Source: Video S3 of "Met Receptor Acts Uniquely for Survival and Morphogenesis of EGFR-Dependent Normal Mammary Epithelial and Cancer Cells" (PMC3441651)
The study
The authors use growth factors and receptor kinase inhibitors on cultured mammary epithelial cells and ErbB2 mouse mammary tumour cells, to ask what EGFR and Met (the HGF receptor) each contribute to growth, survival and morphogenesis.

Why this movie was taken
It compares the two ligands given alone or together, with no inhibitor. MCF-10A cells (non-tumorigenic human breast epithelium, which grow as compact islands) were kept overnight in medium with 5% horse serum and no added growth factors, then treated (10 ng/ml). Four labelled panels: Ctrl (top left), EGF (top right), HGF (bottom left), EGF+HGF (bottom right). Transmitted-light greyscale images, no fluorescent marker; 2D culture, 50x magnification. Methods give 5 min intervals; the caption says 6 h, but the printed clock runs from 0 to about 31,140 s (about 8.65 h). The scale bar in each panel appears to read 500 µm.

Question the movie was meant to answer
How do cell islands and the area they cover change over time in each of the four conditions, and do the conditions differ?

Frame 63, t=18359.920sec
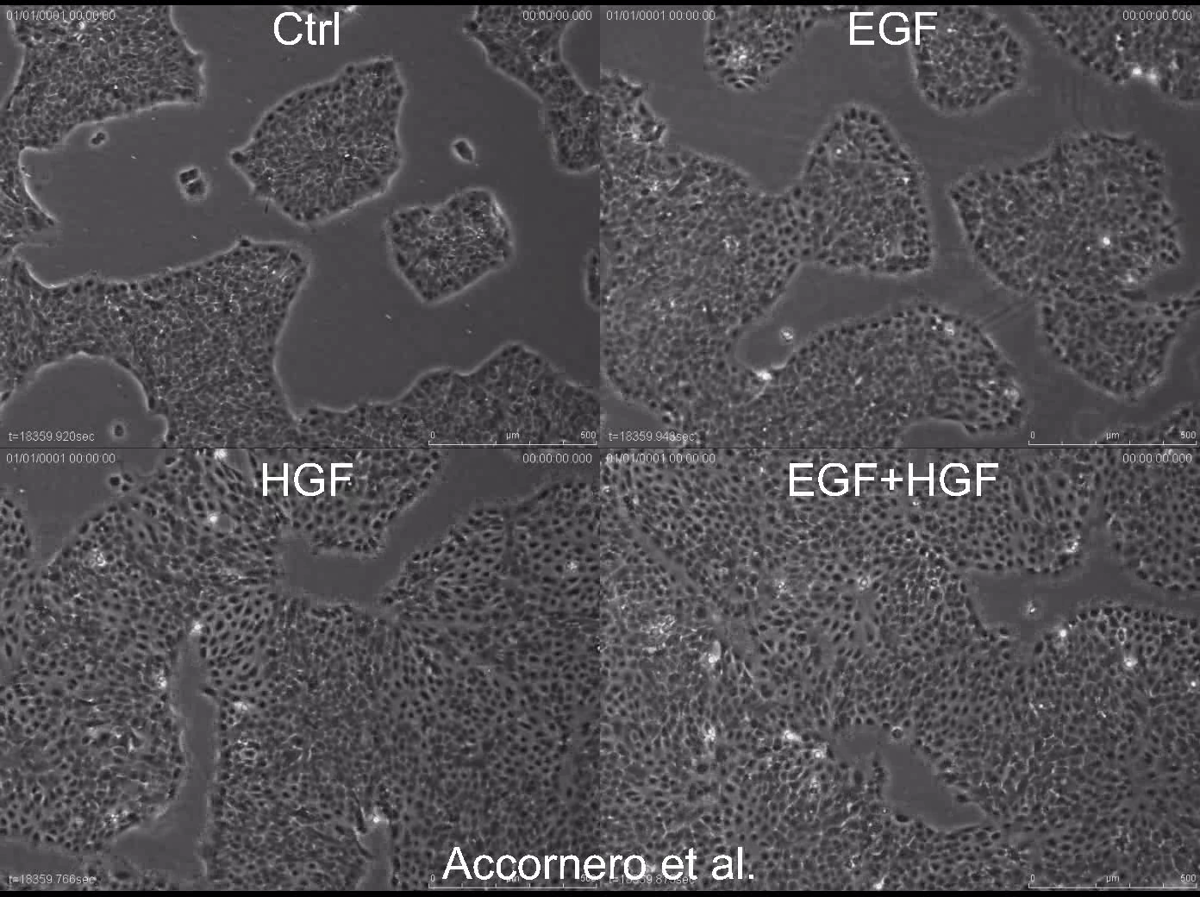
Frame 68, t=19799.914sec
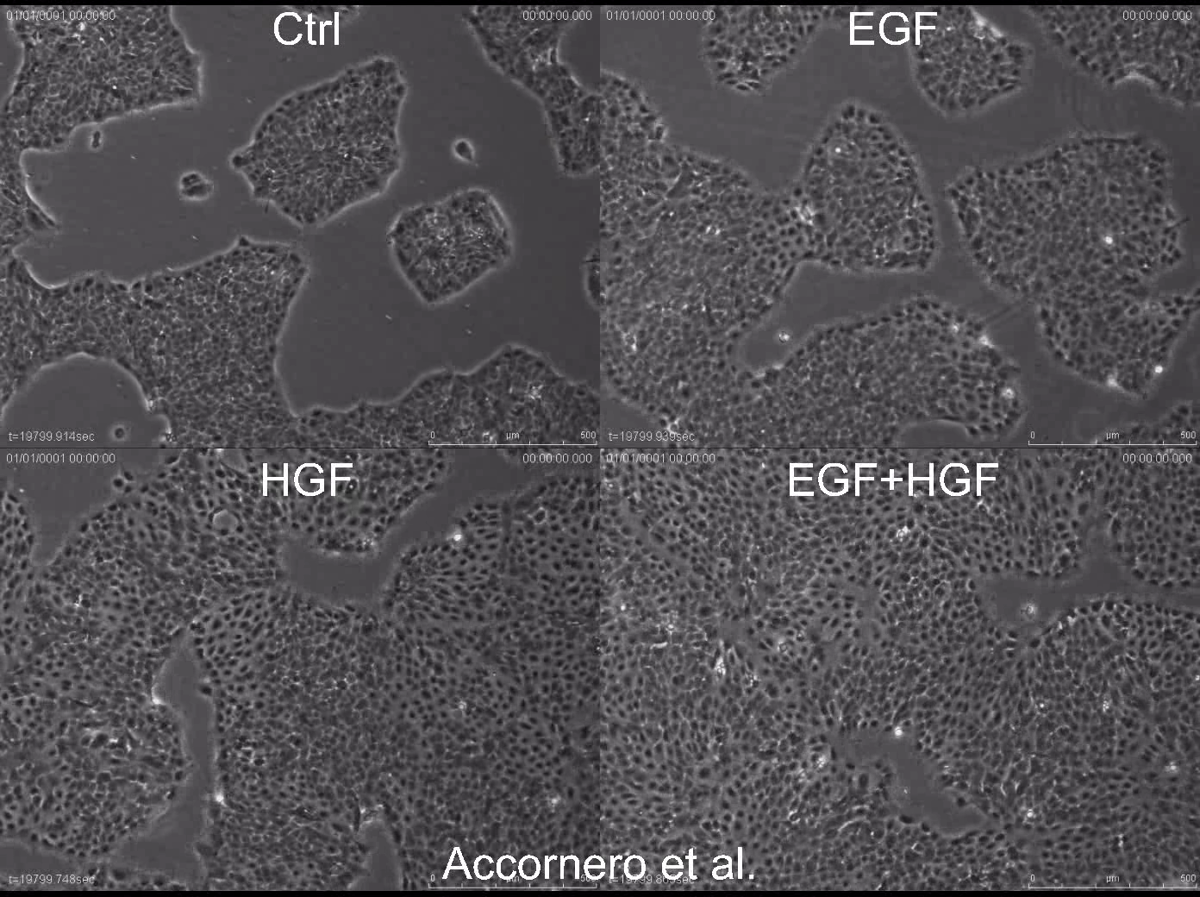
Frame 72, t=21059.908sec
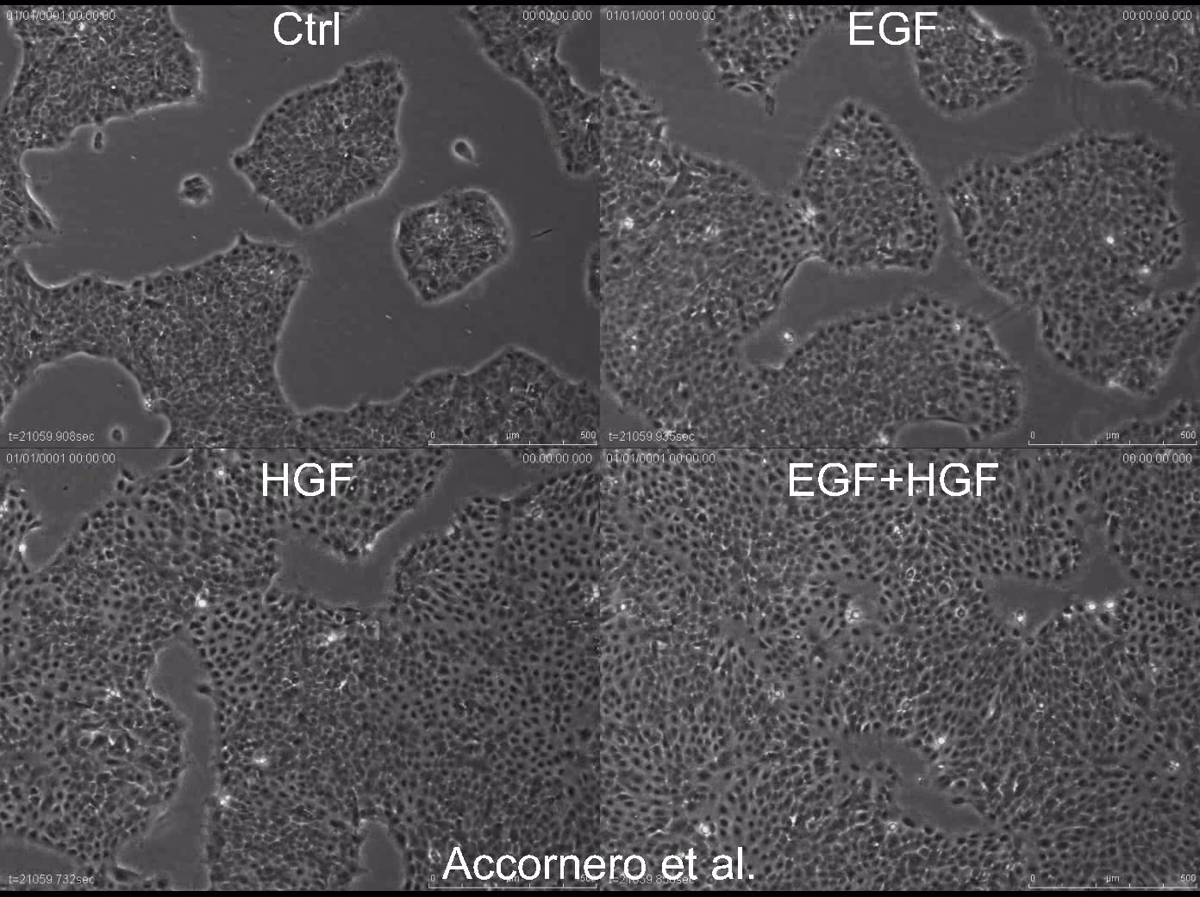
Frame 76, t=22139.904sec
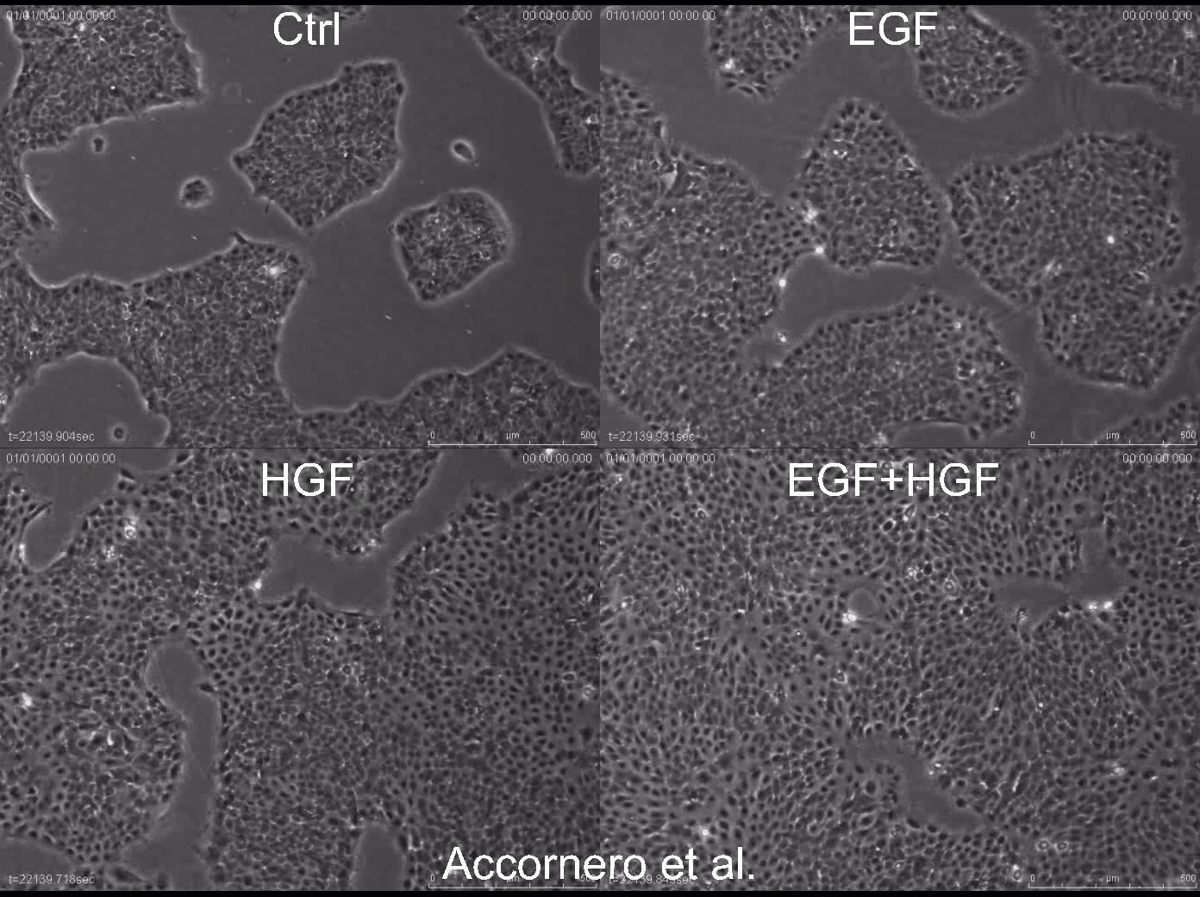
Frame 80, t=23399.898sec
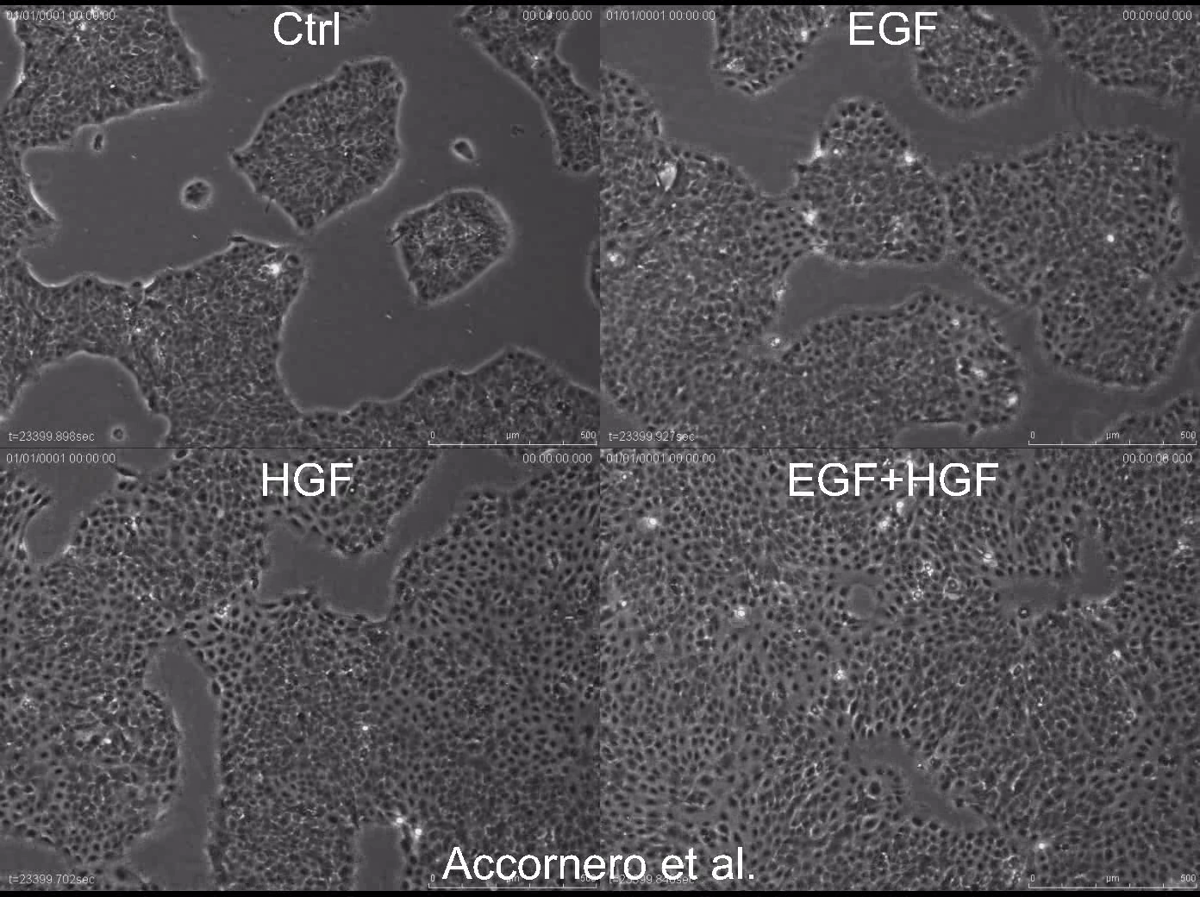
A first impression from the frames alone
HGF-only sheets reverse from advance to retreat after about 330 min, but sheets with both ligands do not. Seen: the HGF corridor and upper space narrow until about 330 min, then widen and acquire smooth rounded outlines; the bridge between sheets holds. The EGF+HGF gaps keep shrinking to near confluence. Known: HGF can drive Met internalization and degradation. Inference: Met output falls below what is needed to oppose edge tension, and EGFR signalling covers this loss. HGF depletion, serum exhaustion or a field-specific effect are alternatives. A timed reversal within cohesive epithelium is not a plain ligand ranking and is not explained by the background.

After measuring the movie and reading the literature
HGF-only cell sheets advance, then partly retreat
In one filmed field of breast epithelial cells given only HGF, 3 of 4 gaps in the sheet grew again after about five and a half hours, while in the one field given EGF and HGF both remaining gaps kept closing.

What cannot be tested comes first: there is one field per condition, no comparable second movie, no late signalling blot and no add-back of ligand. The cause is therefore open.

What is seen is a real but modest reversal in the HGF-only field. Cover rises from 56% to about 92% at 330 min and ends at 89.5%. Before about 300 min the sheets gained more than ten times the area they lost; afterwards they lost 9,655 pixels and regained 3,367. From 330 min to the end, 3 of 4 gaps grew; counted from 300 or 360 min it is 2 of 4. The corridor is the strong case, nearly doubling while its two edges move apart, which excludes drift. Tissue flow turns from expansion to slight compaction and nucleus-like spots become about 6% denser. In the EGF+HGF field none of 2 gaps reopened overall, and in the EGF field none of 4 did.

Several results limit this. The reversal is staggered: one gap keeps closing until about 445 min, and the upper space re-closes and opens again. EGF sheets also pulled back locally between 160 and 280 min before resuming, and retreating stretches of edge outnumber advancing ones in the untreated field (18 to 12). The EGF+HGF gaps were narrower at 330 min than the main HGF gaps, so that comparison is not matched, although EGF gaps as wide or wider did close. EGF+HGF flow is slightly negative late on. Rounded cells accompany some openings but are about twice as common in the EGF+HGF field.

The simplest account is that HGF's spreading drive is short-lived and the sheets then behave more like untreated ones, while EGF is still driving expansion late. Transient HGF effects are known: HGF-treated MDCK islands peak in speed at 2 h and decline, and Met phosphorylation in corneal cells tapers over 12 h. What remains new is the modest net reopening in MCF-10A. That EGFR compensates for lost Met output is not shown and not needed, because EGF alone was still expanding.

The paper plots confluence from this video only to 6 h, with HGF slowing and the combination ahead; the later retreat is not plotted and was not found in the text read. Figure 3B, in full growth medium at 24 h, does not test it. Replicate fields matched for gap width, with EGF or HGF added at 5 h, would decide.

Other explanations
1) General pulses of spreading and pausing, with retreat when drive is low. For: EGF upper bare area grows from 35,463 px (159 min) to 37,740 (280) before closing, with 9,084 px lost in 144-260 min; divergence in the three ligand fields dips near 190-230 min and rebounds near 270-330; the HGF upper space oscillates. Against: HGF does not recover net closure by 519 min. About 0.25.
2) Field geometry or flow from outside the view. For: one field per arm, sheets cut by the frame, EGF+HGF gaps narrower (27-30 px) than the main HGF gaps (39-52). Against: EGF gaps as wide or wider (74 and 51 px) close, and the narrowest HGF gap (18 px, at the frame edge) opens, so width alone does not decide. About 0.2.
3) Local detachment at rounded cells (mitotic or dying; not distinguishable). For: such cells sit at opening sites in frames 59-68 and 73-77. Against: bright blobs are about twice as frequent in EGF+HGF (28.8 versus 15.1 per frame, frames 81-105), which closes, and do not rise in HGF. About 0.07; perhaps a local trigger.
4) HGF depletion: indistinguishable from waning drive and included in it. Plain serum exhaustion is unlikely because EGF panels continue.
5) Drift, focus or threshold artefact: below 0.03.

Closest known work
Nearest: PMC5379206 (opened, passages). MDCK islands with 10 ng/ml HGF expand faster; speed peaks at 2 h and falls to control level by 12 h. Same: a time-limited HGF boost in a cohesive sheet. Left as new: a modest net reopening of gaps in an MCF-10A field, and its absence in the accompanying EGF+HGF and EGF fields.
PMC10622846 (opened, passages): Met phosphorylation peaks at about 30 min and tapers over 12 h; c-Cbl/Cbl-b loss prolongs it and speeds healing. Corneal cells, 50 ng/ml; no reversal in the passages read.
PMC3447816 (opened, passages): HGF+EGF synergise in RPE migration, with transient ERK/PKC. No timed reversal in the passages read.
PMC9546880 (opened, passages): MCF10A with single ligands over 48 h; HGF cells migrated least. No HGF+EGF arm in the passages read.
PMC3435317 (opened, passages): HGF-treated DA3 wounds decelerate after closure; no reopening in the passages read.

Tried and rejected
Stage drift: rejected, corridor edges diverge. Threshold dependence: rejected, the decline is present at three thresholds. One synchronous switch at 330 min: rejected, turns range from about 300 to 445 min. "Only HGF sheets retreat": rejected, EGF retreats locally at 160-280 min and Ctrl tiles retreat too (18 versus 12 advancing). "EGF+HGF gaps are width-matched": rejected, they are narrower; my earlier "similar size" held for area in two hand-drawn boxes only. More rounded cells as the cause: not supported, they are commoner in EGF+HGF. PIV speed was noisy and not used. Searches for sheet retraction or dewetting found no closer HGF case; this is weak evidence of absence.

